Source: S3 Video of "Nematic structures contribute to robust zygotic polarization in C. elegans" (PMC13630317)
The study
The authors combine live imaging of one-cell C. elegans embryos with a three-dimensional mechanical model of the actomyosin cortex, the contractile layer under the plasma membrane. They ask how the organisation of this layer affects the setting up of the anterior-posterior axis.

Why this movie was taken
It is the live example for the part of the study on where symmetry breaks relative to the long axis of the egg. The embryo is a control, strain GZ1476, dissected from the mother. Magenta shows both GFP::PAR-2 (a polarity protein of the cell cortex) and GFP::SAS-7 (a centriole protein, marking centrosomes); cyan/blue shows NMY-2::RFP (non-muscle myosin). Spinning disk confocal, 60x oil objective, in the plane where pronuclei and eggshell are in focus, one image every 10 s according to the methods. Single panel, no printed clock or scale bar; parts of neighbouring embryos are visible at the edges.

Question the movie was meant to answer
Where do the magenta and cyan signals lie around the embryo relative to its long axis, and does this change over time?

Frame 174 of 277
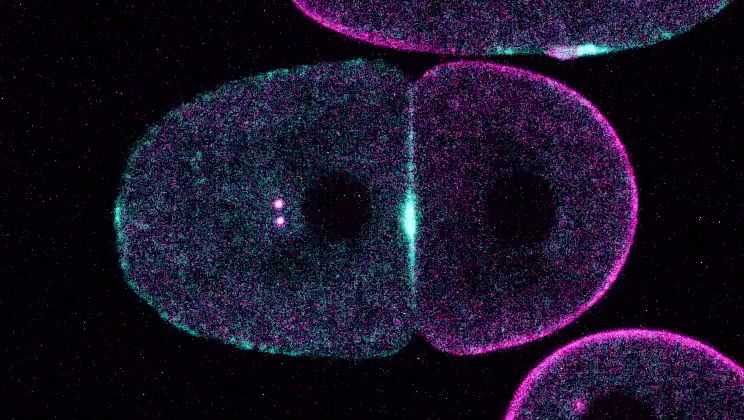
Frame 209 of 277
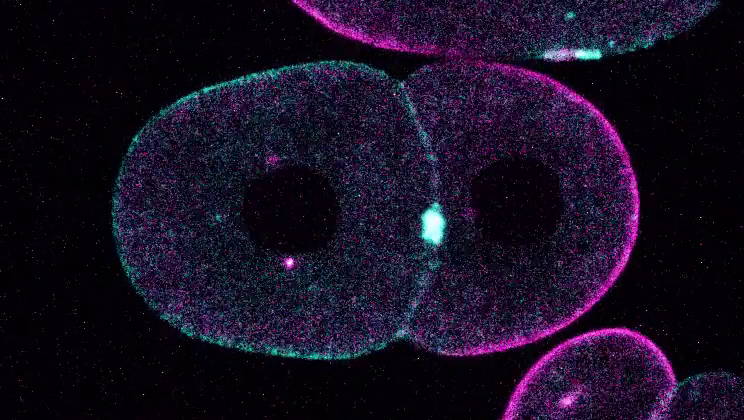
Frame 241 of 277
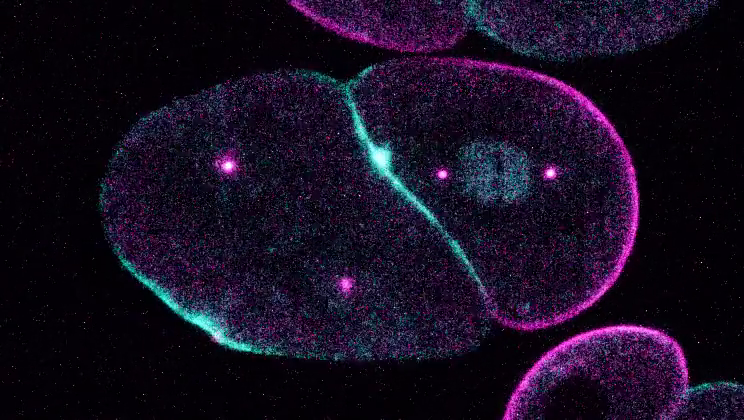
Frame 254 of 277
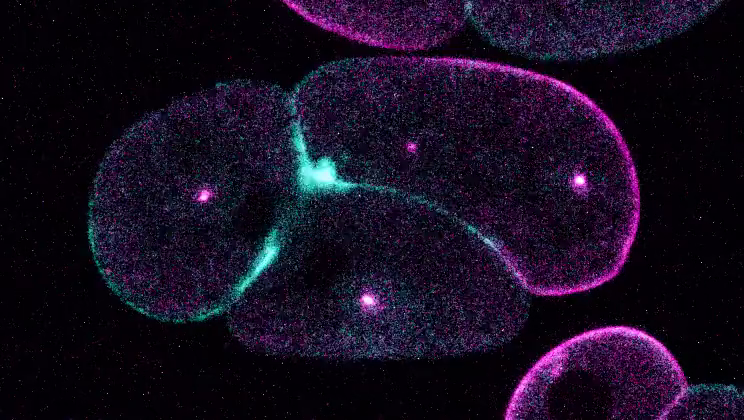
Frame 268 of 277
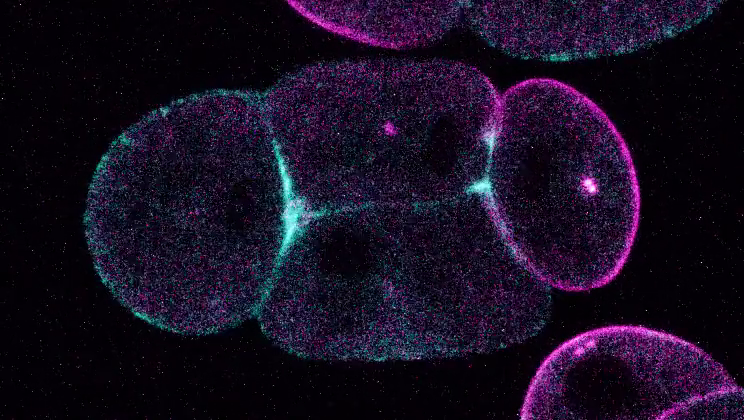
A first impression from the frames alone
The first-division remnant changes shape, pushes a knob into P1 and ends as a rounded, GFP-bearing body on the EMS side. Frames: tapered NMY-2 condenses (174-209), gains a small knob toward P1 (245), becomes lobed (253-254), and by frames 268-277 a rounded body with a mixed GFP/NMY-2, ring-like rim sits beside the three-cell junction on the EMS side. Known: midbody remnants in early worm embryos can be taken up by particular cells. Inference: this may be the start of uptake by EMS, with GFP from PAR-2-bearing membrane wrapped around it. The notes describe only shrinkage.

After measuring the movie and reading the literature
A green ring where division remnants meet
In one worm embryo reaching four cells, the myosin clump left by the first division bulges toward the posterior cell and dims, and a hollow green-tagged ring about 2 micrometres wide then appears where three cells meet, possibly membrane around a leftover division structure, though this was not tested.

Said first: the tests that would show engulfment (membrane and midbody markers, separate PAR-2 and SAS-7 colours, z-stack, later times, mutants) cannot be run on this file. Everything below is one event in one embryo.

When the worm zygote divides, the contractile ring leaves a midbody remnant that a particular cell later swallows. The first reader suggested that this movie catches the start. The pixels support part of the description. The myosin deposit rounds up between frames 172 and 205. A knob toward P1 appears at 243-246 and the whole body bulges that way from 247. As the AB furrow arrives at 254-257, the body becomes lobed and dims; because it was saturated and filmed in one plane, loss and movement out of focus cannot be separated.

Then a hollow GFP ring about 2.2-2.4 um wide (assumed egg length) forms at the ABa-ABp-EMS corner. GFP exceeds myosin crosstalk in all eight sectors in 11 of 11 frames from 267, against at most four sectors in the 21 frames before. The ring shape itself is secure in 7 of 7 frames, 271-277: score 32-44 against 7-14 expected from crosstalk and at most 28 at other junctions. At 268-270 it is no better than other junctions. Myosin contacts in the same frames show no excess, while the PAR-2-rich P2-ABp contact does. Myosin lies inside and on the ABa side, so the rim is mainly GFP.

Three parts of the claim fail. The ring straddles the corner and ends slightly below the extrapolated EMS-ABp line, so 'EMS side' is not shown. The first-division body cannot be tracked into it; the AB remnant is expected at the same spot. And the neighbouring EMS-ABp contact has almost no GFP excess, so the ring is not simply adjacent PAR-2-rich cortex folded around.

Uptake is still plausible: P1/EMS takes the P0 remnant and EMS the AB remnant, P0 uptake follows P1 furrowing by 7 +/- 4 min and engulfed remnants gain a membrane coat. This movie ends about 3 min after furrow onset. I give a wrapped remnant about 50%, split between P0 and AB; folded membrane and an AB bridge remain open.

The source paper's text and supplements do not discuss it; Fig 4 could not be opened. The other live movies, as viewed, are one-cell stage. Remnant uptake is known; what remains new is a single GFP ring whose identity is untested.

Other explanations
1. Folded membrane or small gap at the three-cell corner in cross-section, no engulfment (about 25%). For: stays at the junction; one plane; sits on the contact line. Against: regular closed ring in 7 of 7 frames; far brighter (R 124) than the EMS-ABp contact (R 44).
2. AB intercellular bridge or closing AB ring in section, not yet a remnant (about 15%). For: AB furrow tip reaches this point at about f254-256; AB midzone is known to be swept to EMS. Against: the rim is GFP, not NMY-2; AB contacts have no GFP excess (-10, -5).
3. Optical or display artefact (about 5%). Against: controls follow the crosstalk curve and P2-ABp gives the expected GFP; outline sharpness steady. For: compressed 8-bit file, saturated deposit earlier.
4. Something else, such as an unrelated vesicle (about 5%).
The dimming at f254-261 may be movement out of plane; it is not evidence of degradation.

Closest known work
Nearest: PMC5087666 (Fazeli 2016; opened). NMY-2-labelled P0, AB and P1 midbodies are released and phagocytosed; P0 uptake 7 +/- 4 min after P1 furrowing; PIP2 reporter surrounds internalised midbodies. Same: remnants, stage, a coat. Differs: theirs has membrane markers and mutants; no GFP::PAR-2 coat in the passages read.
PMC6983721 (Bai 2020; opened): P0 remnant goes to P1/EMS; AB furrow pushes the midzone to EMS, which engulfs it. Same: cells and place. Differs: no PAR-2 ring in the passages read.
Ou 2014 and Singh & Pohl 2014, cited by both, did not come up in the searches and were not opened.
Left as new: only the GFP (PAR-2/SAS-7) ring at that corner, once; a search for PAR-2 with midbody phagosomes found no report.

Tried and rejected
Crosstalk as the source of the rim: rejected for f267-277 (8 of 8 sectors in 11 of 11 frames; myosin contacts at -10 and -5). Before f267 most whitish GFP in the deposit is explained by crosstalk.
Ring from f265-268, as I first read it: narrowed to f271-277 by the fixed-radius test. Earlier free-radius fits often latched onto arcs or other edges, and their nulls were cytoplasm only and less densely searched; a check replaces them. In a check some alignment centres were interpolated; the fixed-radius centres of a check agree within 1 px.
PAR-2 drawn simply from the next-door EMS contact: not supported (+4).
Tracking the P0 body into the ring: failed at f263-264.
Dimming as loss of myosin: rejected as untestable (saturation, one plane).
P1 remnant as a repeat: the EMS-P2-ABp junction has GFP and NMY-2 but no visible ring at f262-277, and its ring scores (13-28) stay below the ring's from f271. It is younger, so a weak negative.

